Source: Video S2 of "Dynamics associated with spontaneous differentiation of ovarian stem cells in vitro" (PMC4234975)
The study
The authors scrape ovarian surface epithelium (OSE) from the ovaries of peri-menopausal women and from sheep, culture the mixed cells for about three weeks in medium with 20% serum, and characterise the small putative stem cells and the larger cells they call "oocyte-like structures" by staining, cell sorting and live imaging.

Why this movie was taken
It is part of the live-imaging record of untreated human OSE cultures, filmed for short periods at regular intervals. The caption says the subject is a larger oocyte-like structure. The paper describes these structures as lying close to mesenchymal fibroblasts attached to the dish. The frames have no labels, so the caption's structure is not marked. Single panel, transmitted light (Hoffman optics, inverted microscope), grey scale, with no fluorescent marker or dye described for this imaging. Live videos were recorded at X200 or X400; which was used here is not stated. 300 frames; culture day, frame interval and scale are not given, and no clock or scale bar is printed.

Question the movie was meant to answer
Does the oocyte-like structure change in shape or internal appearance over a short period in culture, and if so, how?

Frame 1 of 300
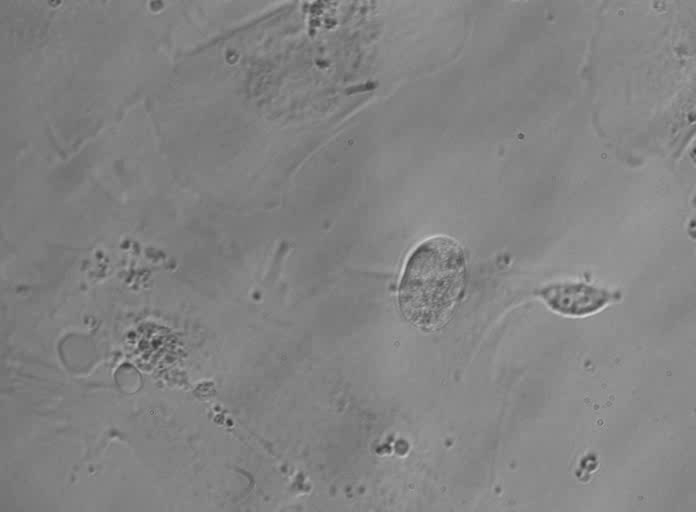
This is a mixed culture scraped from the surface of a human ovary, in which flat mesenchymal cells spread on the dish and rounder cells sit on or among them. The oocyte-like structure is probably the large ovoid cell near the centre, the only big, compact, granular cell in view. It stands thick enough to refract strongly at its edge, so it is rounded up rather than spread, and its cytoplasm is packed with fine granules, probably organelles and vesicles. A thin, clear margin follows part of its lower border, which could be membrane lifted from the granular cytoplasm. I can make out neither a definite nucleus nor a convincing zona pellucida, so the form alone does not make it an oocyte; a rounded stromal or epithelial cell, a macrophage or a stressed cell could look similar.

Beside it, a smaller spindle-shaped cell holds a long, curved process, as a fibroblast-like cell does when polarised on its substrate. The very thin, spread cells behind, with granules heaped around their centres, and the clear vesicles nearby suggest an aged culture with some degenerating cells.

Shape change would require the cell's actomyosin cortex, its adhesions or its volume control to act. The movie tests whether they do; one frame cannot show whether the cell is active.

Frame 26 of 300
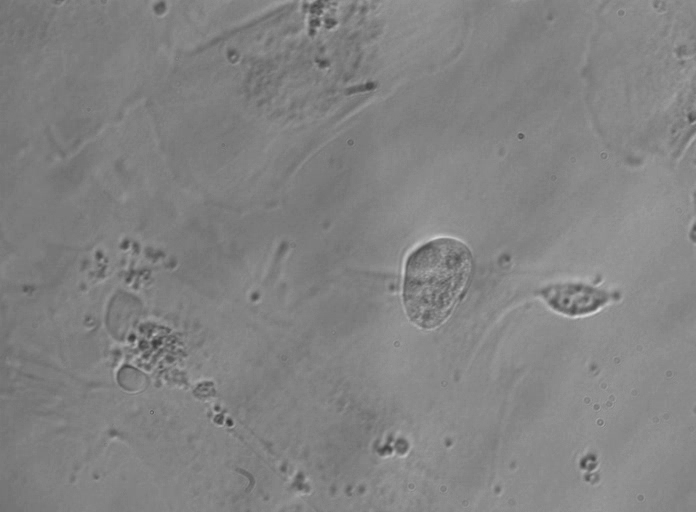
The large ovoid cell is actively reshaping: its upper end first rises, then broadens and sinks toward the spindle-shaped neighbour while its lower end narrows, so the oval becomes a pear. The change runs through the whole interval and the spindle cell keeps its form, so drift or refocusing alone cannot explain it. Uneven contraction of the actomyosin cortex is the likely cause, squeezing cytoplasm toward the broader end. The thin clear margin below is lost as the granular cytoplasm comes to fill the outline, as if a shallow bleb had been drawn back in, though a focus change could contribute. A small ring-shaped body stands out in the broadening end; it could be a vacuole or organelle cluster and is too small and ill-defined to call a nucleus. Such shape change shows a deformable cell but does not identify an oocyte.

One earlier reading needs correcting: the clear vesicles by the heavily granular spread cell are not simply signs of degeneration. One fades while another swells from near the granule heap, which looks like blebbing, with pressure relieved at one weak cortical site as another gives way. Stressed living cells and dying cells both bleb.

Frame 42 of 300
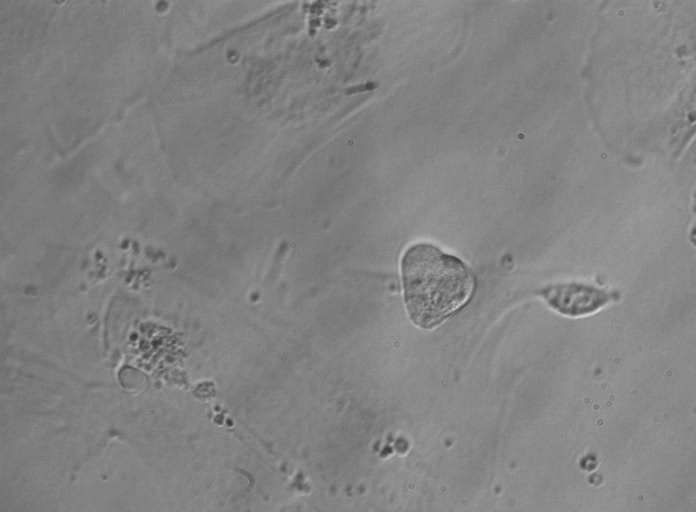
The large ovoid cell is now pushing out a second lobe, so its pear shape was a passing stage in continued reshaping. The lobe starts as a shallow, finer-textured crescent at the upper side away from the spindle cell, then swells as a crease deepens beside it. Meanwhile the old broad shoulder sinks and bulges toward the spindle cell, and the lower edge facing that cell straightens.

This looks like a large bleb-like protrusion: cortical tension probably raises internal pressure, and cytoplasm flows out where the cortex is weak or loosely bound to the membrane. Granular cytoplasm fills the lobe, so it isn't just lifted membrane. The opposite flank stays in place, perhaps held by adhesion. The one-sided notch isn't evidence of division, though two closely pressed cells can't be fully excluded.

The spindle cell hardly changes. Beside the granular spread cell, the larger clear vesicle fades while the round one persists, consistent with bleb retraction or with loss of focus.

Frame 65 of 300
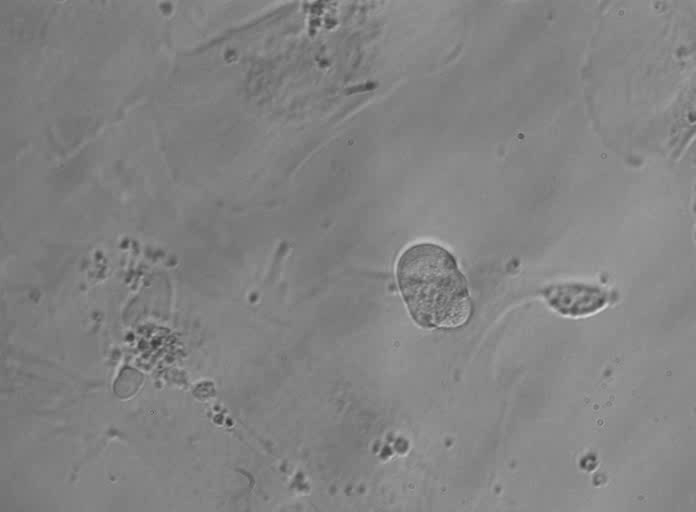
The large ovoid cell now seems to be passing its bulge around its edge. The newer upper lobe widens into a smooth dome, while the old shoulder and the crease between them slide down the flank facing the spindle cell. Most of this happens early in the interval. The shoulder then settles as a finer-textured lobe at the lower corner, bounded by a second crease, and the heart shape becomes a blunt oblong.

This resembles the "circus movements" of dissociated embryonic cells, in which a bleb travels as membrane detaches from the cortex at its leading side and a new actin cortex re-forms behind. That mechanism is a guess here. Coarse granules remain mainly mid-cell, so the lobes probably fill with more fluid cytoplasm. The moving crease makes two pressed cells or a cleavage furrow less likely.

Above the granule heap of the spread cell, a new clear vesicle swells as the one beside it fades. With nearby granules still sharp, this favours repeated blebbing over loss of focus.

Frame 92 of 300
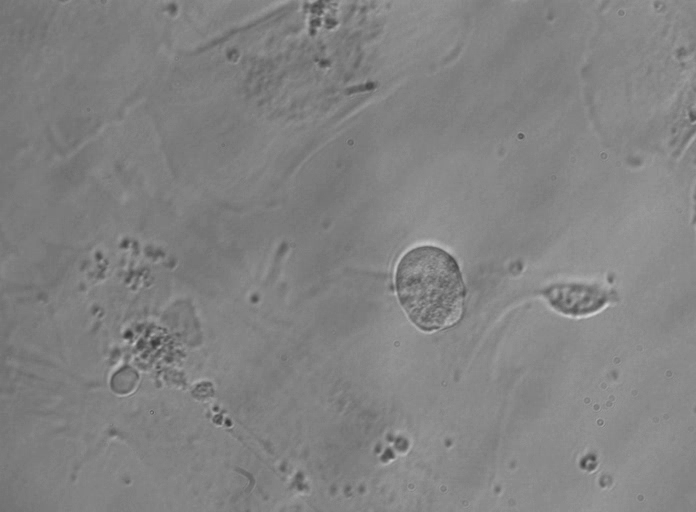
The large ovoid cell is drawing its bulge back in and rounding up, with the blunt oblong relaxing into a nearly smooth egg. The crease on the flank facing the spindle cell shallows gradually, and the lower corner lobe shrinks almost where it is, leaving only a slight, paler flattening while the lower pole becomes more tapered. A contractile actin cortex has probably re-formed under the lobe's membrane and pulled it in, as in other blebbing cells (PMC3989058), returning cytoplasm to the body, where granules now look more evenly spread. The overall outline area changes little, which fits redistribution better than marked swelling or shrinkage, though thickness is unseen.

The lobe hardly travelled during this interval, so the earlier comparison with circus movements is weakened for this cell. Loss of the crease argues further against division or two pressed cells.

The granular spread cell now makes the stronger case. Its upper clear vesicle fades and, late on, another swells one step further round the granule heap; the successive blebs since the start have advanced in one rotational sense, the same as the ovoid cell's bulge. The spindle cell's body keeps its form.

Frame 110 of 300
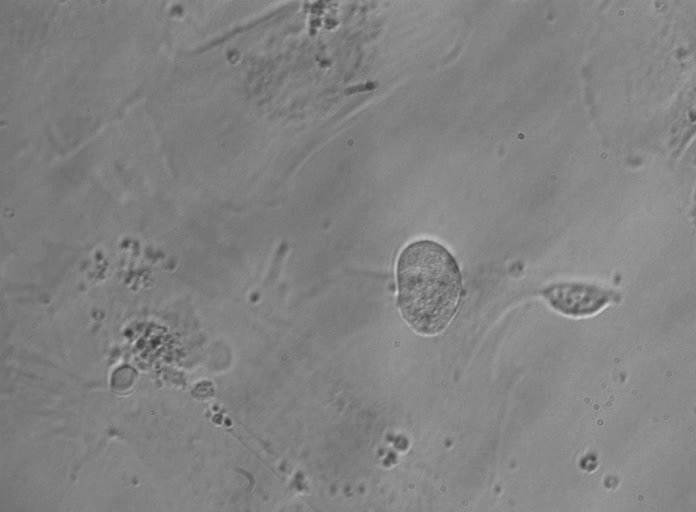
The large ovoid cell is lengthening and narrowing as it absorbs the last of its corner lobe. The paler flattening on the side facing the spindle cell gradually disappears into a smooth edge, while both poles extend a little and the flanks draw in. The projected area changes little, so cytoplasm has probably been redistributed. Uniform cortical tension would favour a sphere, so stronger contraction around the waist or restraint by adhesion is more likely. This refines my earlier "rounding up": the surface smooths, but the cell becomes more elongated. Small dark spots remain on both flanks at mid-height and could mark attachments, though underlying material is possible. No cleavage furrow or definite nucleus appears.

In the granular spread cell, the broad clear vesicle beside the heap gives way late in the interval to a rounder one lower along the same side. A bleb may have shifted along the cortex, or a new one may have replaced it. The spindle cell's body holds its shape.

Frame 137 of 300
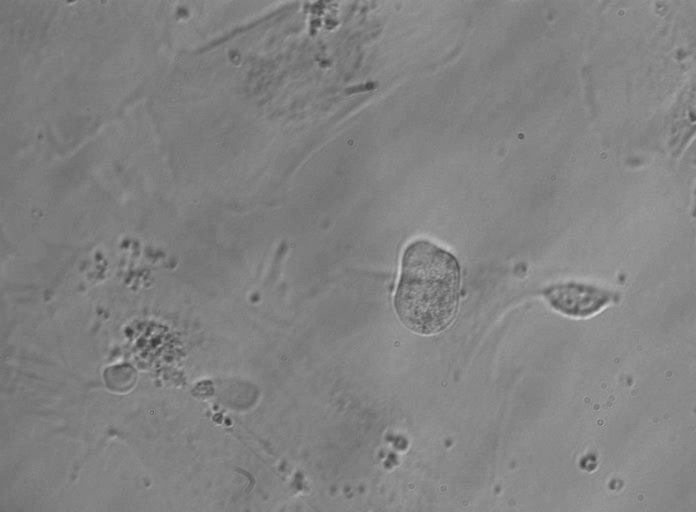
The large ovoid cell reverses its taper: the lower half fills out into a broad, round pole, then swells mainly on the side away from the spindle cell, while the upper half narrows. The fullest part of the outline has therefore moved on from the old corner lobe across the lower pole, in the same rotational sense as before. Circus-like movement regains some support, although a broad swelling is travelling now and not a distinct bleb. A hollow forms early in the flank away from the spindle cell, just above that side's dark spot, and deepens gradually. Later, the upper edge facing the spindle cell flattens to an oblique slope with a blunt shoulder. Contraction of the upper cortex probably pushes cytoplasm into a more relaxed lower half, where the coarser granules lie. A faint line crosses the cell near this level, in line with a thin strand outside. It keeps its height while the granules slide past, so a fibre beneath the cell fits better than a surface fold. The uneven waist isn't convincing cleavage.

In the granular spread cell, the clear vesicle enlarges, stretches along the cell's side, spans both positions, then fades behind as its leading part persists. A travelling bleb now fits better than separate replacements for this step.

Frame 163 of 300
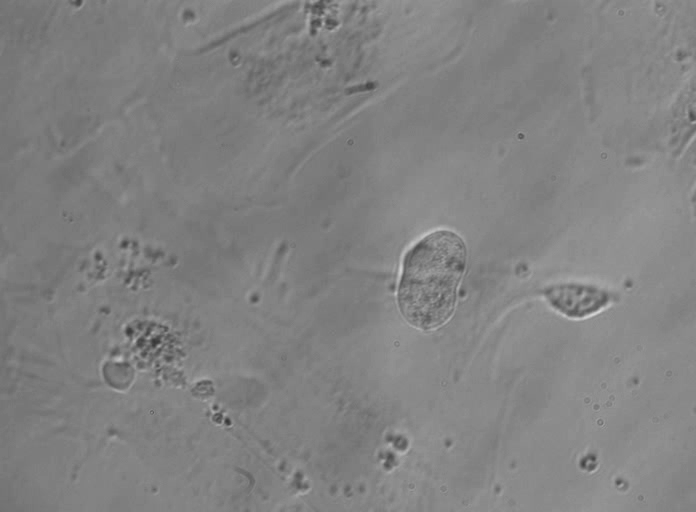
The large ovoid cell swings its upper bulge across its top toward the spindle cell and becomes kidney-shaped. The oblique slope facing that cell first fills out to a blunt top, then swells into a finer-textured dome, mostly late in the interval, while the opposite shoulder flattens. The lower half narrows slightly, so cytoplasm is probably being pushed back upward by cortical contraction. The bulge moves in the same rotational sense as in the earlier episode, which further supports the circus-movement comparison.

The deeper hollow switches flanks and now lies beside the dark spot facing the spindle cell. The cell edge pulls clear of that spot, which stays exactly where it was, so the spot is probably material on the dish and not part of the cell, and it isn't visibly tethering this flank. The faint cross-line also holds its height. A small dark body appears in the upper half near the hollow, much where the ring-shaped body lay in the first pear stage; it could be a vacuole, gathered organelles or a fold, not an identifiable nucleus.

The granular spread cell's travelling bleb expands further by the nearby small granular body until about frame 150, then fades; its separate rounded bleb on the other side of the heap remains. The spindle cell's body stays essentially unchanged.

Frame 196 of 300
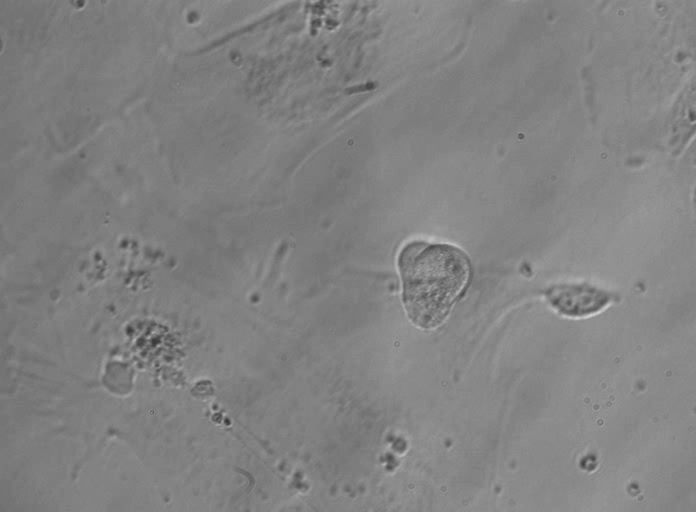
The large ovoid cell starts another round of bulging, with a new lobe at the upper shoulder away from the spindle cell, much as in the earlier heart-shaped stage. For the first half of the interval, its lower end merely tapers and its dome broadens. A curved line then appears inside that shoulder, and a smooth, finer-textured lobe swells quickly beyond it. Cytoplasm probably flows through or past weakened cortex; the line could be cortex left behind or a membrane fold. Meanwhile, the old dome sinks and bulges along the flank facing the spindle cell, partly over that side's dark spot. The repeated site and direction strengthen the circus-movement comparison.

The dark body now looks rounded, like the ring-shaped body of the first pear stage, and stays almost in place as the dome sinks around it, so it is probably one persistent vacuole or organelle cluster; nuclear identity remains unproven. The notch still lacks the form of a cleavage furrow.

The granular spread cell's remaining bleb pushes out a smaller second bulge at its outer end, which widens and merges with the first to leave a broader, paler bleb. Its membrane probably yielded again at one weak spot, so this is renewed expansion and not retraction. The spindle cell's body holds its shape.

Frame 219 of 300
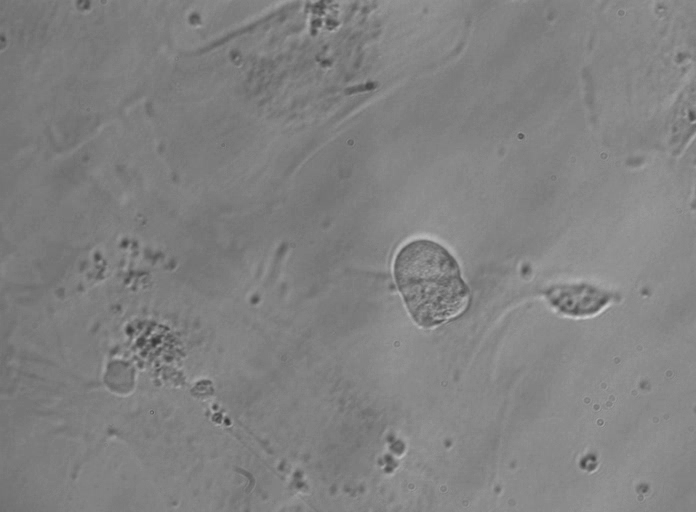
The large ovoid cell carries its new lobe through the same sequence as in its first episode, so circus-like movement now looks like a recurring pattern. The upper lobe quickly widens into a broad, finer-textured dome. The curved line inside it sweeps toward the spindle cell together with the crease and ends at the cell's edge, so it probably marks the moving border between the new lobe and the old dome, perhaps old cortex being passed or a travelling fold. The old dome then sinks more slowly down the flank facing the spindle cell and ends as a blunt lower shoulder. A paler rim, bounded by a fine line, forms along the straightened edge below it, probably lifted membrane or a fold.

The crease slides to mid-height, where it nearly meets the faint cross-line. This resembles a furrow, but the crease arrived by moving and the opposite flank stays smooth, so division is unsupported. Coarse granules mostly occupy the lower half. The small rounded body is lost from view as the crease passes over it, and dark bodies reappear in nearly the same part of the upper half at the end, so it was probably masked and did not travel with the sinking dome.

The spread cell's bleb and the spindle cell's body change little.

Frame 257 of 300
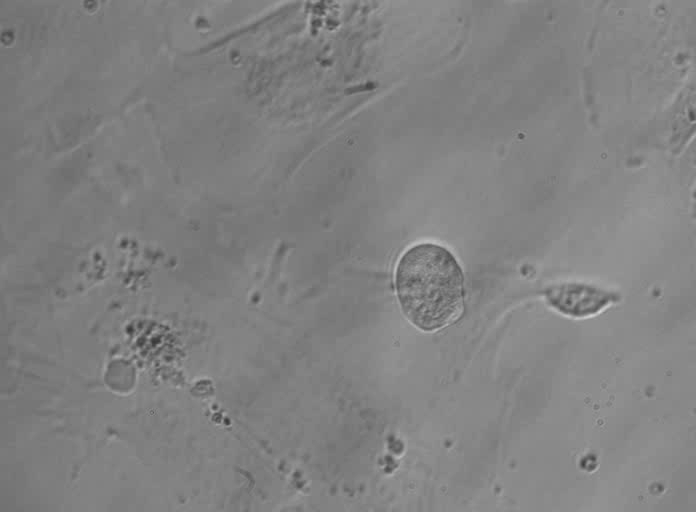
The large ovoid cell retracts its lower shoulder and smooths into an egg, so its second round of bulging reaches the same stage as the first. The shoulder slips slightly downward while the crease above it shallows quickly. The remaining corner lobe then shrinks more slowly where it is, leaving a pale, flattened margin beside the lower pole. A contractile cortex has probably re-formed under that membrane and pushed cytoplasm back into the body, where coarse granules now look less confined to the lower half. The distinct lobe again travels down one flank and stalls at the same corner.

The loss of the crease again argues against division. The cross-line doesn't go with it: only its middle part weakens, while the part nearer the outside strand keeps its contrast and height. A fibre under the cell therefore still fits better than a surface fold. The dark spot facing the spindle cell reappears at the same place as the bulge recedes, as expected of material fixed to the dish.

The spread cell keeps its bleb, which looks slightly rounder, and the spindle cell's body is essentially unchanged.

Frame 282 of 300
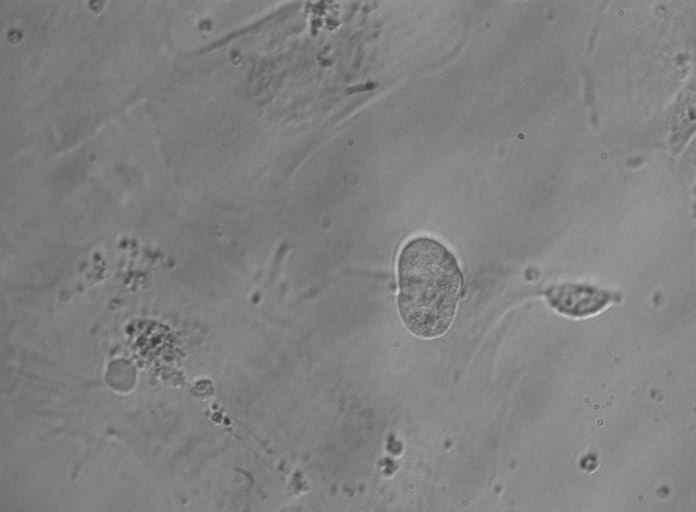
The large ovoid cell absorbs its remaining corner lobe and lengthens into a narrower, slightly waisted oval, much as it did after the first round of bulging. The pale margin beside the lower pole disappears first, then both poles extend gradually while the lower half draws in. Cortical contraction around the flanks probably pushes cytoplasm toward the ends. The repeat suggests that elongation is a regular phase between bulging episodes.

The waist forms at the two mid-height dark spots: one flank is slightly notched at its spot, while the flank facing the spindle cell first comes to a blunt point and then bulges shallowly over its spot. The spots themselves don't move, so an anchored or obstructed edge is possible on the notched side. The faint cross-line stays at its old height, clear near the outside strand and weak in the middle, although there is no deep crease now; that independence again favours an underlying fibre. The small rounded body in the upper half becomes indistinct late on, and no definite nucleus or cleavage furrow appears.

The spread cell's bleb and the spindle cell's body change little.

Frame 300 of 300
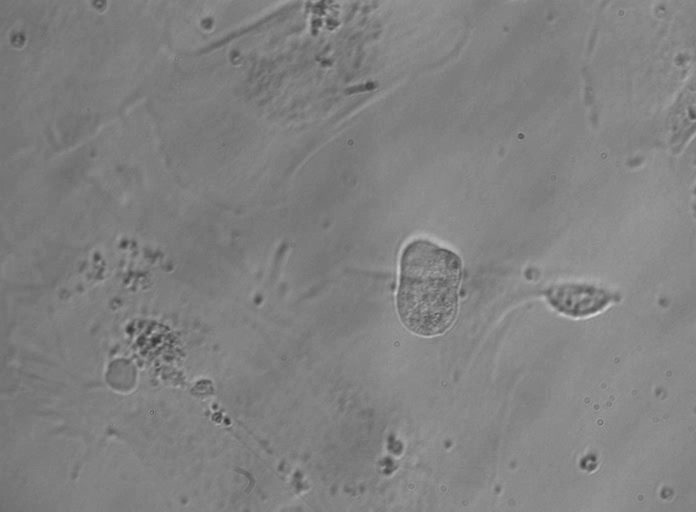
The large ovoid cell leaves its elongated phase and begins reshaping at the top again, as it did after the first round of bulging. The upper edge facing the spindle cell gradually flattens, then dips into an oblique slope ending in a blunt shoulder, while the flank below draws back and uncovers its dark spot. The upper cortex is probably contracting unevenly and displacing cytoplasm. The small rounded body becomes clear again at the shoulder late on, close to where it lay in earlier rounds; it could be a vacuole, organelle cluster or fold, but isn't an identifiable nucleus.

The cross-line becomes distinct across nearly the whole cell, in line with the outside strand and just above the fixed spots. Its unchanged height through two rounds of reshaping favours an underlying fibre. The slight waist is no convincing furrow.

The spread cell's bleb and the spindle cell's body barely change. The movie thus shows a living, repeatedly contracting and bulging cell whose granules redistribute, but this behaviour doesn't establish oocyte identity, and the recording ends before another lobe forms.

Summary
In this human ovarian surface culture, the large ovoid cell, probably the captioned structure, repeatedly deforms while staying in place. Uneven actomyosin contraction probably drives cytoplasm into weaker cortical regions, and cortex re-forming under each bulge pulls it back. Times are frame numbers because the interval is unknown.

The cell becomes pear-shaped by 26, then pushes out an upper lobe by 42. This widens into a dome by 65 while the older shoulder moves down the flank facing the spindle cell. The corner lobe shrinks into an egg by 92, and the cell lengthens by 110. Its lower pole, then its lower flank away from the spindle cell, swells by 137 as the upper edge becomes oblique, and its top swings toward the spindle cell by 163. A second lobe appears by 196, with the dome and shoulder at 219, the egg at 257, elongation at 282 and the oblique top again at 300. The distinct lobe travels only partway, but in the first round the swelling goes on across the lower pole in the same sense before a new dome grows.

The granular spread cell's blebs step round its granule heap in that same sense until the last one fades by about 170. A separate rounded bleb, present from the start, gains a second bulge around 170–185 and then stays stable. The spindle cell's body barely changes.

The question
Yes, the ovoid cell changes shape: the movie answers this part clearly. Egg, lobed, domed and waisted forms recur, shown by frames 1, 42, 65, 92, 137, 196, 219, 257 and 300. Neighbours keep their positions, so drift or refocusing cannot explain it.

Internal appearance is answered partly. Granules redistribute as finer-textured lobes fill, with coarse granules mostly in the lower half at 219 and more even by 257. A small rounded body is clear in the same upper region at 6–30, 170–196 and 300 and hidden or indistinct between, so focus and folding could contribute. The cross-line never moves and probably lies beneath the cell. No definite nucleus, zona pellucida or convincing division appears. Oocyte identity, real duration and volume change remain unanswered.

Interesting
1. The ovoid cell's outline best matches itself about 160–165 frames later (correlation about 0.8), which could mean a cortical contraction oscillator. I am confident of the resemblance, but barely two rounds make regularity tentative. In the study's companion movie (Video S1), a rounded granular cell also passes a clear bleb more than a third of the way round its edge, so the behaviour isn't unique to this cell. Longer timed recordings, live actin, myosin and calcium reporters, and reversible ROCK or myosin inhibition would test it.

2. The waist recurs near two dark spots and a cross-line that stay fixed throughout (137, 300). The line continues an outside strand, so an underlying fibre is fairly likely. Whether it restrains the cell is less certain: the edge facing the spindle cell pulls clear of its spot at 163 without moving it, while the opposite flank stays notched at its own. Z-stacks, matrix and paxillin staining, and cutting the strand would distinguish restraint from coincidence.

3. The granular spread cell's successive blebs advance more than halfway round its heap by about 150, in the ovoid cell's rotational sense, then stop, while its second, rounded bleb stays put. Two neighbours may share an unstable cortex yet follow different timing. The order is clear; the cause, and whether the shared direction is more than chance, are unknown. Live actin imaging with viability, annexin V and caspase reporters would separate active blebbing from dying.

